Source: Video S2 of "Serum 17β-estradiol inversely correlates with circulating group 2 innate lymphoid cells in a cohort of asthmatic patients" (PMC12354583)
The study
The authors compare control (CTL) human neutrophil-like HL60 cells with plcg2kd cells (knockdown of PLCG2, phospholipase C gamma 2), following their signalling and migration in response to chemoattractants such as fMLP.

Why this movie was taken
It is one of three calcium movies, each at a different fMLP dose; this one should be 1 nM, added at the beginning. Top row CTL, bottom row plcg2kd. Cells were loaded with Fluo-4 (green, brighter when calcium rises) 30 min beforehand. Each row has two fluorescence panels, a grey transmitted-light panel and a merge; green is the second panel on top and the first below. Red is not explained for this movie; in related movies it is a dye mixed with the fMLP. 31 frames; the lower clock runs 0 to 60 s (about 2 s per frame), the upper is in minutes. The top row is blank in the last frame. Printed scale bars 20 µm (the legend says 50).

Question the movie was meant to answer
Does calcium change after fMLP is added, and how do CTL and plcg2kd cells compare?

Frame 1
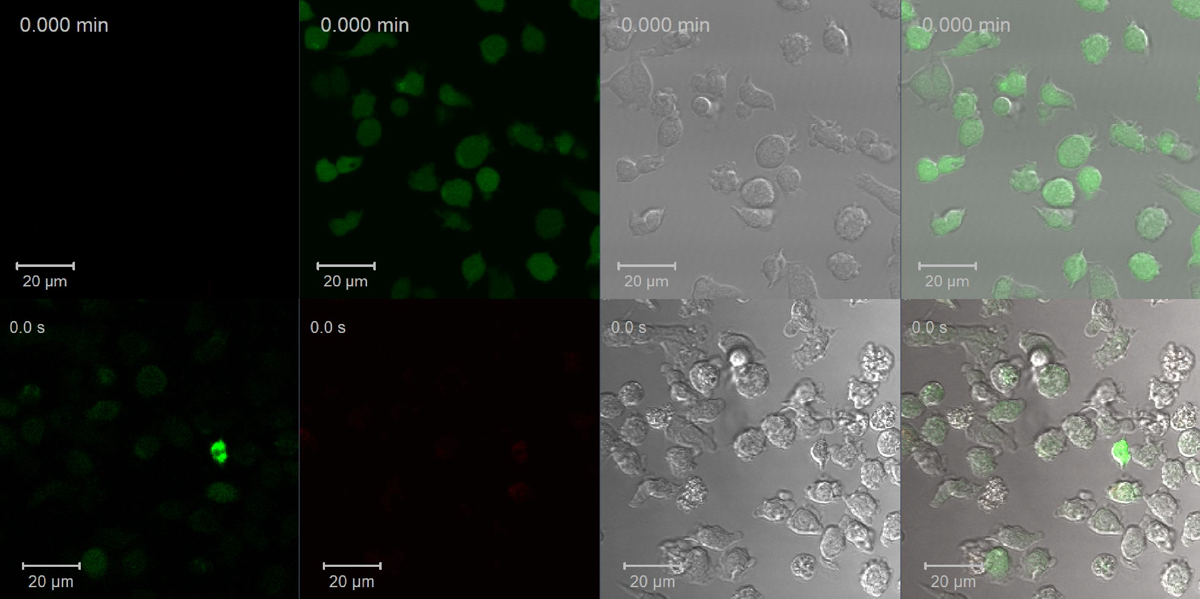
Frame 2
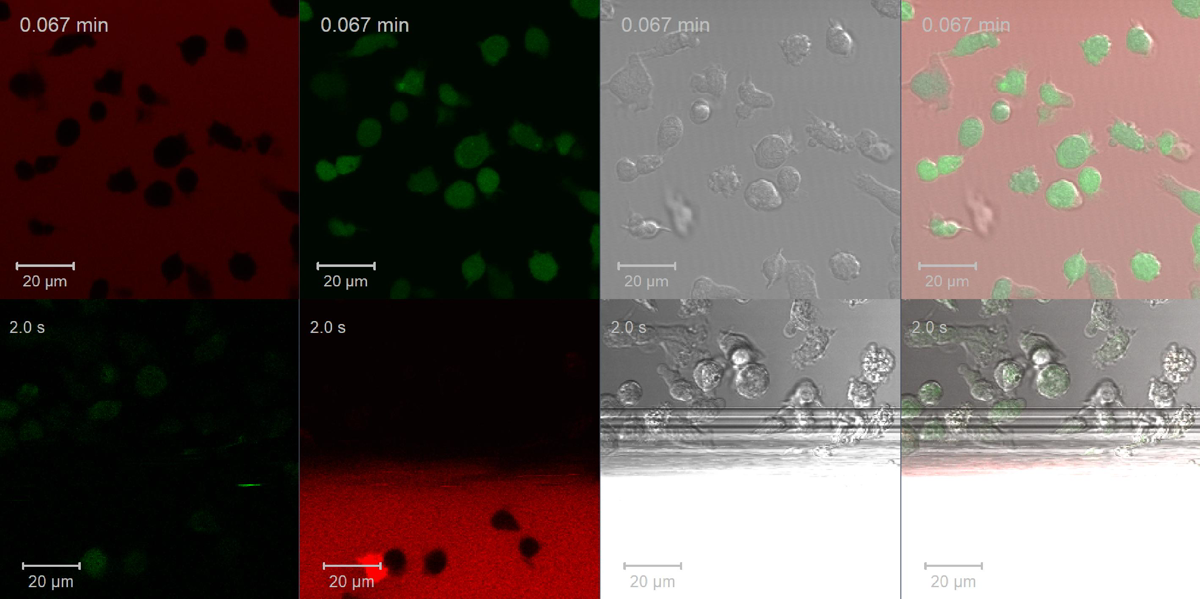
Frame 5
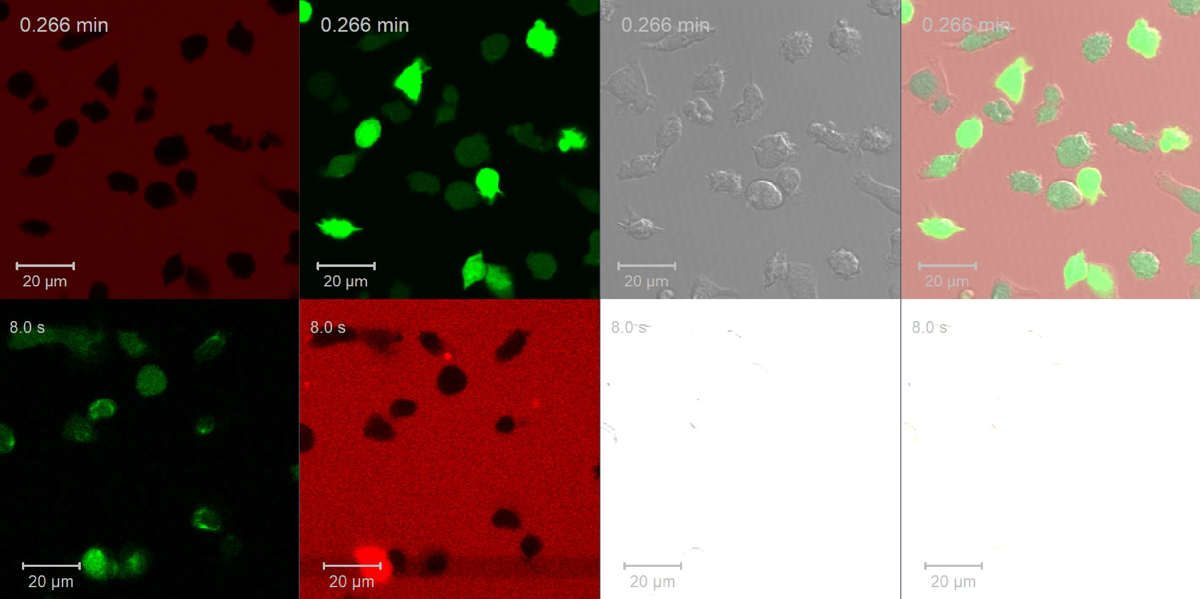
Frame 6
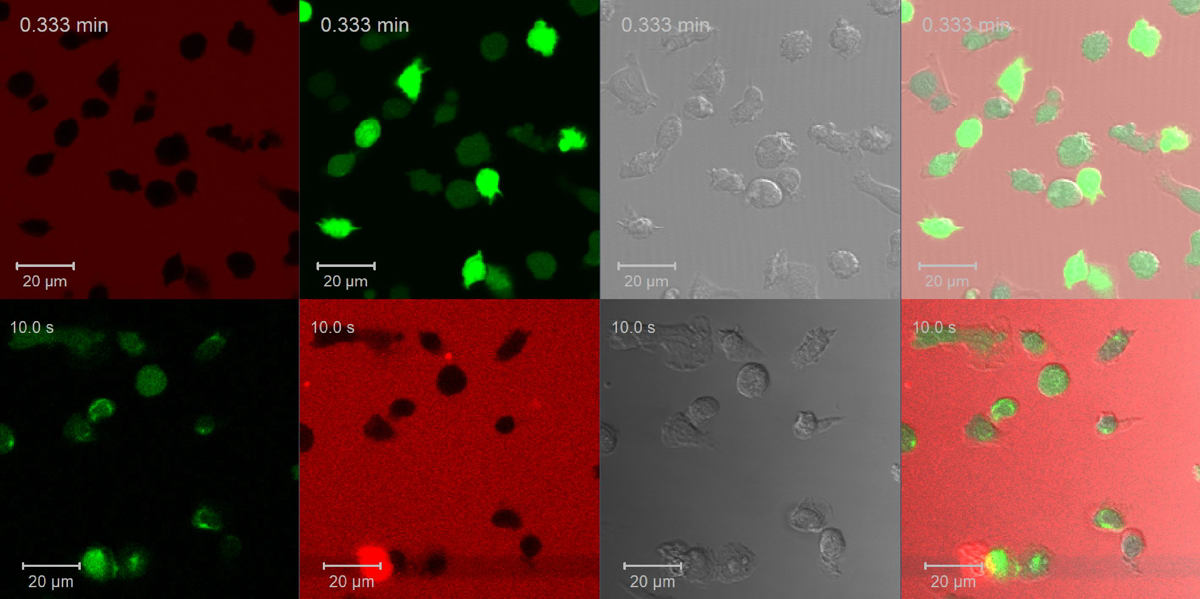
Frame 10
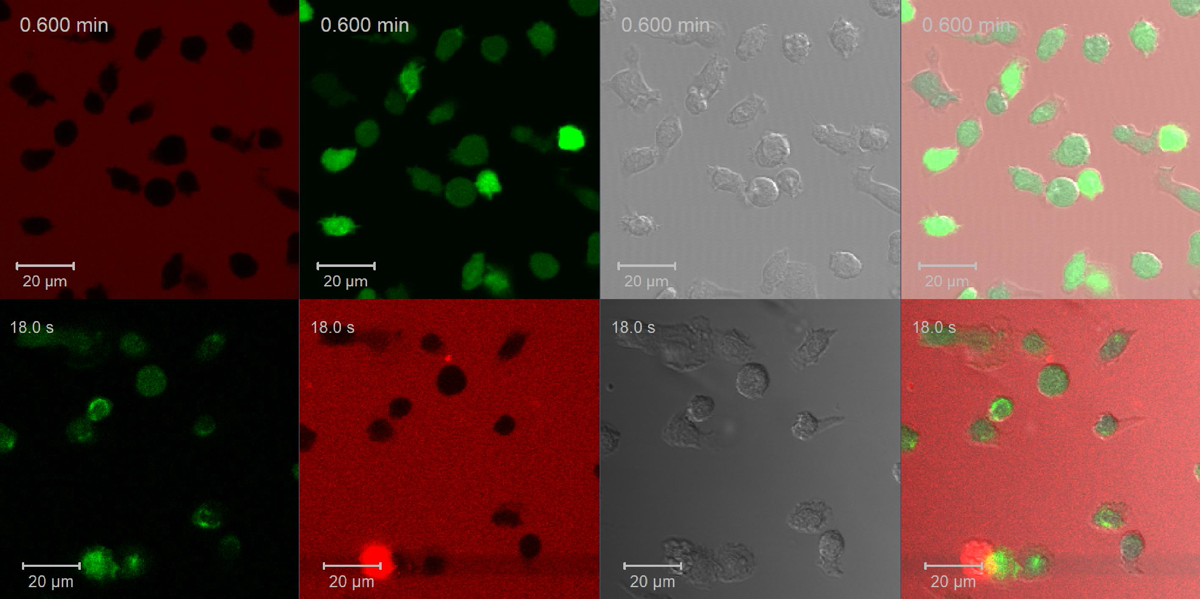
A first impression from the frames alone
The knockdown rise looks too fast and synchronous for a weak dose, so flow may contribute. Seen: dye enters partway through the scan at 2 s; cells already in dye in that scan are still dim, and most visible cells are raised by 4 s. In the same interval many cells vanish from the field. CTL cells, in dye by 4 s, show only three bright cells at 8 s and keep recruiting later. Established: weak receptor occupancy usually gives staggered onsets, and shear can raise calcium through mechanosensitive channels or ATP release. Inference: part of the rise may be mechanical and not FPR1-driven. A higher dose or a focus shift could also explain it, and the rows are sampled about 4 s and 2 s apart.

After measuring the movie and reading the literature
Knockdown row repeats the ten-nanomolar movie
The knockdown cells seemed to respond too quickly for a weak dose because their half of the movie is the same recording as in the ten-times-higher-dose movie, where control cells also respond quickly and together.

No vehicle-only addition was filmed in the movies I opened, so the mechanism below is inferred; the duplication is measured.

The first reader noticed that PLCG2-knockdown cells, supposedly given a weak 1 nM dose of fMLP, raised calcium almost at once and together, and suspected the force of the added fluid. The observation is correct. Dye enters part way down the 2 s scan. Cells already in dye are still dim there, and by 4 s ten of ten measured objects have risen; two other masks give ten of ten and ten of eleven at least doubled. Many cells wash away in the same interval.

The stated puzzle disappears when Video1, the 10 nM movie, is opened: its knockdown row is this recording. All 31 green frames, all 30 valid red frames and all 28 valid transmitted-light frames match their same-numbered partner best, while unrelated rows correlate at about zero. Supplementary Figure S1 shows which label fits. The 10 nM knockdown traces are sampled every 2 s, jump at 4 s, dip at 36 s and recover near 40 s; the movie does the same (jump 10 of 10, dip and recovery 8 of 10), and its brightest cell follows the outlying plotted cell with r = 0.994. The 1 nM knockdown traces are sampled every 4 s, with about one of 14 cells up at 4 s and no dip. So Video S2 very probably compares control cells at 1 nM with knockdown cells at 10 nM and cannot answer its question. The plotted 1 nM data appear to be another recording, so the paper's conclusion is not shown to be wrong.

The speed is not unusual for 10 nM: 7-8 of 11-12 control objects rise by 4 s too. Could flow still add something? In the 0.1 nM knockdown row, with a similar dye front and visible cell loss, none of 12 persisting objects doubled at the first frame after dye (median 1.28-fold against 5.5). Against a complete dismissal, 14 of 15 cells in another mask had small positive steps and four of 12 doubled by 10 s. Shear and display gain are unmatched, so a small mechanical part remains possible. Published PIEZO1 calcium entry in neutrophils was described at about 80 dyne/cm2; the shear here is unknown.

The paper is PMC12354650, not the asthma article supplied. Its calcium section assigns Video S2 to 1 nM and mentions no repeated row; Figure 1 could not be viewed and one search found no correction. This is a probable assembly error worth telling the authors about, not new biology.

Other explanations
(1) Flow or shear. For: the jump coincides with flow that strips cells; no vehicle control; a review I opened reports PIEZO1 calcium entry in neutrophils at about 80 dyne/cm2. Against: the 0.1 nM plcg2kd row has a similar mid-scan dye front and visible cell loss (26 of 29 green blobs unmatched, rough) but 0 of 12 persisting objects doubled at F3 (median 1.28-fold), against 10 of 11 in this row (median 5.5) and 7 of 11 CTL at 10 nM (median 5.0); median steps 1.3 v 35. Counting against my reading: 14 of 15 dark-hole cells at 0.1 nM had small positive steps (0.7-4.6), median about 2-fold from a very dim base, and 4 of 12 (4 of 15 by the other mask) rose by 10 s. The fold shrinks to 1.28 when the mask requires the cell before and after dye. 0.1 nM CTL: 2 of 25 doubled at F3, some on near-zero bases. Shear and display gain are unmatched. Main cause about 0.04; minor contribution about 0.15. (2) Focus shift. Against: cells already in dye at F2 are sharp dark holes yet dim. For: the 36-42 s dip and recovery coincides with red background rising from 92 to 132, so that later part may be optical. For the 4 s rise about 0.03. (3) True 1 nM knockdown kinetics: contradicted by Fig S1B 1 nM; about 0.03. (4) Different sampling (CTL 4 s, knockdown 2 s) exaggerates the contrast: true, secondary.

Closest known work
Nearest: PMC12354650 (opened; calcium section read): same experiment and the same fast 10 nM response plotted; left over is only that the S2 knockdown row is the S1 recording, which I did not find stated. PMC9630474 (opened, passages): same group, HL60 and fMLP doses; no relevant flow control in the passages. PMC12466219 (opened, passages; review): high shear opens PIEZO1 in neutrophils; no fMLP dosing. PMC4052238 (opened, passages): minutes of 0.1-2.75 dyn/cm2 shear increase activation by PAF, while earlier shear lowers the response to fMLP; no seconds-scale calcium jump. One search for a correction found none.

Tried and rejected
Flow as main cause, using 0.1 nM as an internal disturbance control: no matching rise, with the small exceptions given under rivals. Focus and saturation: not the cause of the 4 s rise (4 or fewer saturated pixels after F2). CTL row re-used from Video1: no (about -0.03). Chance match: Video3 gives about 0. Bright-green masks in Video3 missed dim cells; dark-hole masks were biased toward the positions of cells after dye; a mask requiring presence before and after was added. A fold comparison with Fig S1B cell 3 did not agree (movie 3.0 in my ROI, plot about 5.6), probably because of ROI, display scaling and background, so only trace shape is used. Two further objects in that test are scale bars and were ignored. Lost-cell counts are approximate.

